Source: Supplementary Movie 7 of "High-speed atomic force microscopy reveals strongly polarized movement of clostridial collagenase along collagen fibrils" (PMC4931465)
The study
The authors use high-speed atomic force microscopy (HS-AFM) to image collagen fibrils and single collagenase molecules together, asking how the enzymes behave on insoluble collagen. The main enzyme is bacterial ColG; a vertebrate collagenase, MMP-1, is filmed for comparison.

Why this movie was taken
It shows MMP-1. Purified, activated recombinant human MMP-1 is on rat tail type I collagen assembled into flat microribbons on mica, in buffer at room temperature. There are no cells or fluorescent labels: the gold scale is surface height (Z-scale 5 nm). The same images appear twice: left plain; right with a white line giving collagen polarity (N and C ends), and, where drawn, open circles for positions and lines for traces of individual MMP-1 molecules from appearance to disappearance. Scan area 200 × 200 nm, scale bar 50 nm. Stated scan rate 0.3 s per frame; the printed clock runs from 0.0 to 261.6 s. Some file frames are duplicates, so use the clock.

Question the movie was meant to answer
How, if at all, do individual MMP-1 molecules move on collagen fibrils, relative to the fibril axis and polarity?

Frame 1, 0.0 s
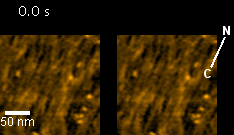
The substrate is a flat microribbon of type I collagen, in which rod-like triple helices pack side by side with a shared polarity. Here they form a fine grain of ridges and narrow clefts running along the marked N-to-C line. Tight winding and packing protect collagen from most proteases. MMP-1 carries a zinc catalytic domain flexibly linked to a hemopexin-like domain. From other work, the two domains together grip and locally loosen the helix, then cut its chains at one site about three quarters of the way from the N end. Because such sites are sparse, a bound enzyme might hop, diffuse along the fibril or move with a bias; single-molecule fluorescence studies have reported biased diffusion of MMP-1 that depends on cleavage. The movie asks whether each molecule moves, and if so whether along the axis and toward which end.

At this moment the ribbon is largely continuous, with a lower pit near one edge. Several compact, taller spots sit on the ridges and cluster inside the pit. They could be MMP-1, but height alone cannot separate enzyme from collagen bumps or other adsorbed protein, and none is marked yet. A single frame shows neither movement nor cleavage; appearance, displacement and disappearance will be the better test.

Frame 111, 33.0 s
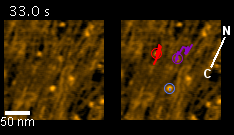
MMP-1 molecules are now moving along the collagen while staying bound to it. Two marked molecules were being followed by 27.6 s, and a third has only just been marked. One has retraced a roughly 40 nm path nearly parallel to the N-to-C line. It first moved toward C but now lies partway back, so it reverses rather than running one way. The second has gone about 40 nm toward C in some 5 s, with reversals and a sideways shift of about 15 nm, so it is not confined to one ridge.

This looks like one-dimensional diffusion guided by the grooves between helices, probably held by weak contacts that keep breaking and reforming, with occasional crossing to a neighbour. Two traces cannot establish a bias.

A tall spot near the ribbon's middle stayed put throughout: a collagen bump or stalled enzyme. Clefts opened and closed again, so they are not evidence of cleavage.

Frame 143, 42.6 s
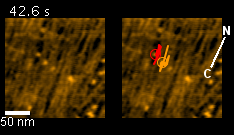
MMP-1 molecules differ in both how long they stay bound and how far they move. The molecule newly marked at 33.0 s was gone by 34.8 s, so it probably detached after a brief contact. The one that had wandered toward C stepped back about 20 nm toward N, then disappeared by 36.0 s. That further reversal argues against steady one-way travel.

By then a new molecule had been marked. It went about 37 nm toward C, nearly parallel to the axis, within only 0.6 s, and has since shuttled back and forth over a shorter stretch. A displacement this fast spans just one or two scans, so sliding and a short hop along the axis cannot be told apart. It first appeared some 25 nm from where the lost molecule was last seen, so a hop by the same enzyme cannot be ruled out.

The longest-tracked molecule has barely moved, lingering beside a pit. Fast displacements mixed with pauses suggest that weak contacts alternate with tighter holding, perhaps at a loosened helix or defect. Clefts look wider now, but they still fluctuate, and no cleavage can be assigned.

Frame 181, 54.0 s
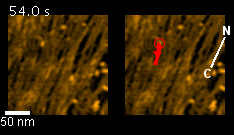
The longest-tracked MMP-1 molecule remains bound and has gone from pausing to making abrupt excursions along the axis. Until about 50 s it jittered near one spot, with small sideways shifts. By 51.0 s it had jumped roughly 25 nm toward C, where it held for over a second; between 52.2 and 52.8 s it moved about 40 nm back toward N, close to the fibril axis, and held again to 54.0 s, while the middle bump barely shifted. Both movements lie almost wholly within the 40 nm stretch it had already explored, so this looks like back-and-forth diffusion in a shallow groove, perhaps bounded by tighter packing or a defect, rather than motor-like travel. The same molecule can evidently switch between holding and moving, presumably without leaving the surface, although each move is too fast to be followed step by step.

Its neighbour was gone by 44.4 s. Another molecule, followed near the bump from about 45.0 to 46.8 s, left only a 20 nm trace and was gone by 48.0 s. Long and brief binding therefore coexist.

The pit beside the long-lived molecule has faded while others near the ribbon's edge look deeper, so loosening of the collagen remains possible but cleavage is not shown.

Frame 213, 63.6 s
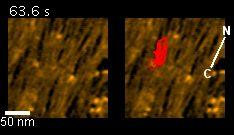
The long-lived MMP-1 molecule is still bound and now ranges more widely, crossing onto neighbouring collagen ridges as well as sliding along the axis. It held near the N-side end of its path until about 55 s. By 57.6 s its trace had stepped some 20 nm sideways and toward N, then run roughly 50 nm toward C. It later lingered near the C-side end, had returned about 20 nm toward N by 62.4 s, and moved back toward C by 63.6 s, ending slightly to the side of its earlier track.

This weakens my idea of a single groove with fixed bounds: the N-side limit was exceeded, although the C-side turning region recurs and may reflect tighter packing. The sideways step could be loose sliding or a brief release and recapture.

An untraced spot nearby also shuttled along the axis, shifting some 20 nm, and could be another enzyme, so mistaken identity is possible. Repeated reversals still favour diffusion; no lasting cut is evident.

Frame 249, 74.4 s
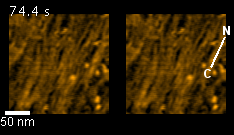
The long-lived MMP-1 molecule has probably detached: it is no longer marked by 65.4 s, after at least 36 s of tracking. The region is then unmarked until another molecule appears at 69.0 s. Its trace first runs about 25 nm obliquely toward N and partly back, then shows a nearly straight displacement of some 50 nm, mostly across the axis, by 70.8 s. Its marker is gone by 72.6 s.

That crossing spans many triple helices and exceeds the size of one enzyme, so sliding in a groove is a poor explanation. The molecule probably let go and was recaptured nearby, although a second enzyme landing could have been linked to the same trace. Hopping therefore looks more likely as a supplement to axial diffusion; there is still no sign of steady travel toward one end.

An unmarked spot beside the middle bump, visible at 70.8 and 72.6 s, has left by 74.4 s, while the bump stays. Toward the N side, a pit recurs beside another spot from 65.4 s onward. Cleavage could produce it, but so could loosened packing or scanning disturbance.

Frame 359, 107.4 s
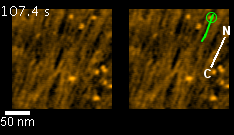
MMP-1 molecules keep binding, exploring the collagen and leaving, and the new traces mostly follow the fibril axis. One molecule, marked by 79.8 s, had retraced a roughly 40 nm stretch so often by 85.2 s that its path had become a broad band; it was gone by 91.2 s. The next moved about 40 nm toward N, oblique to the axis, within two seconds of 91.2 s, then held one place for about 5 s. At 98.4 s its marker is replaced, without a gap, by a new trace at the same point, which moves some 25 nm toward C by 102.0 s and is gone by 103.2 s. This is probably the same enzyme, or one exchanged at a favoured site, so marker changes may overcount detachments.

Meanwhile another molecule moved about 50 nm toward N between 96.0 and 99.6 s. The latest, marked at 104.4 s about 15 nm from where that one first appeared, has also gone some 50 nm toward N, in under two seconds, and now rests near the N-side end of its path. Excursions toward both ends fit groove-guided diffusion, not a motor.

An unmarked spot toward the N side, present since 79.8 s, has stayed put: probably a stalled enzyme or adsorbed protein. Clefts have reopened, but cleavage remains unproven.

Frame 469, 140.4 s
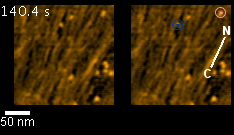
MMP-1 molecules show both mobile and held behaviour in this interval. One, marked by 112.8 s, had moved about 25 nm toward C; by 118.8 s its trace spanned nearly 50 nm along the axis, but the molecule was back near the middle, another reversal. By 123.6 s a different trace had begun near that path's C-side end and run some 25 nm toward C. An unmarked spot remained in this area at 129.6 s, so recapture or missed tracking is possible.

The molecule marked at 135.0 s behaves differently: at 140.4 s it has moved only a few nanometres and still sits beside a cleft. The cleft was already there at 107.4 s, so the enzyme need not have made it; loosened helices may instead offer a tighter hold. Another molecule is newly marked toward the N-side edge.

The edge pit now looks broader and its spots have rearranged. Enzymatic loss of collagen is possible, but so are spot departure and packing fluctuations.

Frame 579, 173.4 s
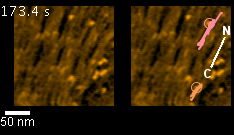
Two MMP-1 molecules now show that holding and sliding are reversible states of the same bound enzyme. The molecule newly marked near the N-side edge at 140.4 s had travelled about 80 nm toward C by 145.8 s, almost parallel to the axis but with a reversal of some 25 nm on the way. It then stayed essentially still from 145.8 to 168.0 s, and by 173.4 s had slid nearly 50 nm back toward N. The long pause probably reflects tighter contact with a loosened helix, a defect or a cleavage-competent site, but its release left no clear persistent cut.

The molecule I described as held beside a cleft later became mobile: its trace spanned about 50 nm along the axis by 163.2 s, and its marker was gone by 164.4 s. On the C side of the middle bump, one visitor shuttled over some 25 nm between 144.6 and 149.4 s and ended toward N. A later molecule, marked there at 164.4 s, first moved about 25 nm toward N, was back near its starting place by 168.0 s, and then moved toward N again.

These reversals still favour axial diffusion. The edge pit shrank and reopened, weakening the case that its earlier broadening was digestion.

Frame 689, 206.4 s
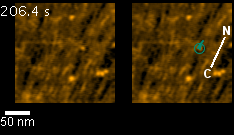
MMP-1 can change tracks and reverse without apparent loss of the collagen. The long-held molecule, followed since 140.4 s, shifted about 10 nm sideways by 178.8 s, then moved toward C in stages, reaching the far end of a parallel path by 189.6 s. It held there at 195.6 s, had returned nearly 50 nm toward N by 201.0 s, slid some 30 nm toward C again, and was back at the N-side end when last marked at 204.6 s. The sideways step spans several triple helices, so loose sliding or brief release and recapture is likely. Each lane was travelled both ways, which favours guided diffusion.

Another molecule, marked from 184.8 s, went nearly 60 nm toward N within about a second by 189.6 s and had returned toward C by 192.0 s. A new trace covers part of that path from 193.2 s, perhaps the same enzyme. The newest molecule appeared at 205.2 s, over 60 nm from where the long-held one was last seen but within about 5 nm of the place where that one had held from 145.8 to 168.0 s. It has since jittered over some 15 nm. A second visit to the same place hints at a favoured site.

Several deep N-side clefts narrowed while others opened toward C, consistent with shifting packing; spots in the edge pit also dispersed. Neither demonstrates cleavage.

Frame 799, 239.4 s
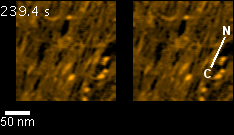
MMP-1 again reverses along the collagen, and a spot that had long been stuck begins to slide. The molecule that had been jittering at 206.4 s went nearly 60 nm toward N, almost along the axis, by 207.6 s and held there for over 3 s. By 211.8 s it had shifted about 10 nm sideways and returned some 30 nm toward C in a neighbouring lane, where it stayed until 217.8 s; it then slid back toward N and was unmarked by 220.8 s. An unmarked spot sits within a few nanometres of that C-side resting place at 234.0 s and soon leaves, so a favoured binding site or recapture is plausible.

The unmarked N-side spot, fixed from about 79 s, started to move at about 227 s. It was some 25 nm toward C by 228.6 s, beyond its old position toward N by 232.8 s, toward C again at 238.2 s and back near its starting place now. It moves along a narrow cleft that had opened beside it by about 220 s, and the cleft partly closes or is filled as the spot passes. This looks like a held MMP-1 released into sliding, perhaps because the packing loosened, but it was never traced and could be another protein.

A further molecule, marked at 228.0 s at one end of a row of spots crossing the axis, moved nearly 20 nm toward C before its marker was lost. The middle bump grew taller at 234.0 s and then subsided, probably because protein transiently settled on it. The N-side cleft could reflect collagen loss, but earlier clefts closed again.

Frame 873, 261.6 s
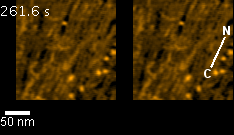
MMP-1 is still exploring the collagen both ways near the end of the movie. One molecule, marked from 243.0 s, went about 36 nm toward C by 244.8 s, returned almost to its starting place by 246.6 s, and was unmarked by 247.2 s. In less than 4 s it made a complete round trip close to the axis, which is what diffusion along a groove would give and one-way travel would not. The last marked molecule, at 255.0 to 255.6 s, left no trace of movement, so it was probably a short contact. No marker follows.

The unmarked N-side spot keeps shuttling along its cleft over some 25 to 30 nm and now sits within it, toward C from where it had long been fixed. It behaves like the traced molecules, so it is probably a bound enzyme, though protein moving in a gap would look alike. The cleft narrowed at 243.0 s and reopened, so it did not simply persist, and cleavage there remains unproven.

Spots in the edge pit regrouped repeatedly, and the pit is now shallower, which argues against progressive digestion.

Across the movie, traced molecules moved mainly along the axis, toward both ends, with pauses and occasional sideways steps. This favours groove-guided diffusion with hopping, although so few traces cannot exclude a weak bias.

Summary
Type I collagen packs its triple helices into parallel ridges and grooves, giving MMP-1 a directional track. Bound MMP-1 moves along this track, pauses, reverses and sometimes shifts sideways, probably through weak contacts that break and reform. At 0.0 s compact spots were present, but none could be assigned to enzyme. One molecule, followed from about 27 s until about 65 s, shuttled mostly along the axis, with its path still narrow at 54.0 s, and then stepped sideways by 57.6 s. Another crossed about 50 nm of ribbon by 70.8 s, more like release and recapture than sliding. From 79.8 to 107.4 s, further traces ran toward both ends. A molecule marked by 140.4 s travelled about 80 nm toward C, held from 145.8 to 168.0 s, slid back toward N by 173.4 s, then shuttled in a neighbouring lane until 204.6 s. A spot fixed since about 79 s began sliding along a cleft at about 227 s. One molecule made a 36 nm round trip from 243.0 to 246.6 s, and the last marked contact, at about 255 s, was brief. Clefts and the edge pit opened and closed, so progressive digestion was not evident at 261.6 s.

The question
Largely answered for axis, only partly for polarity. Marked MMP-1 molecules do move while apparently bound, mainly along the fibril axis and toward both N and C ends: in nine well-resolved traces the typical (rms) displacement in 0.6 s is about 12 nm along the axis but only about 3.5 nm across it. The clearest examples are the repeatedly retraced path at 54.0 s, the pause and return by 173.4 s, and the round trip at 243.0 to 246.6 s. Sideways movements at 57.6, 70.8 and 178.8 s show that confinement to one groove is not absolute. Of 21 traces measured from first to last position, 14 end toward C and 6 toward N, but the mean net shift, about 3 ± 7 nm (s.e.m.) toward C, is not distinguishable from zero. This favours diffusion with occasional hopping over steady transport. A weak bias remains possible: traces are few, identities depend on the authors' tracking, and recapture can mimic continuous binding. The movie does not show whether movement depends on cleavage.

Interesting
First, the same molecule alternates between long holding and rapid movement, most clearly from 145.8 to 173.4 s, and another molecule appeared within about 5 nm of that holding place at 205.2 s. It may be a loosened helix or cleavage site. I am fairly sure of the pause but unsure of its cause. Compare catalytically inactive MMP-1, MMP-1 lacking the hemopexin domain and collagenase-resistant collagen.

Second, the motion followed here is slow. The axial displacements correspond to roughly 100 nm² per second, thousands of times below the diffusion reported by fluorescence for MT1-MMP, said to agree with MMP-1 (PMC3164694). Enzymes that fast would leave the field between scans, so this movie probably selects slow or held molecules. New traces that begin at or near lost ones (98.4 and 193.2 s) may be brief release and recapture. Moderate confidence; tip pushing or a second enzyme could look alike. Vary ionic strength, enzyme concentration, tapping force and scan direction, and use sparse dual-colour labelling.

Third, clefts in the collagen open and close, and a long-fixed spot began to slide along one soon after it opened. Reversible packing may expose binding sites or release held enzyme. I am confident that clefts fluctuate but not that MMP-1 causes it: in the companion movie of ColG with the inhibitor o-phenanthroline, the collagen pattern changes about as fast, so active cleavage seems not to be required. Image enzyme-free ribbons under identical scanning, then test whether pauses and releases coincide with cleft opening.

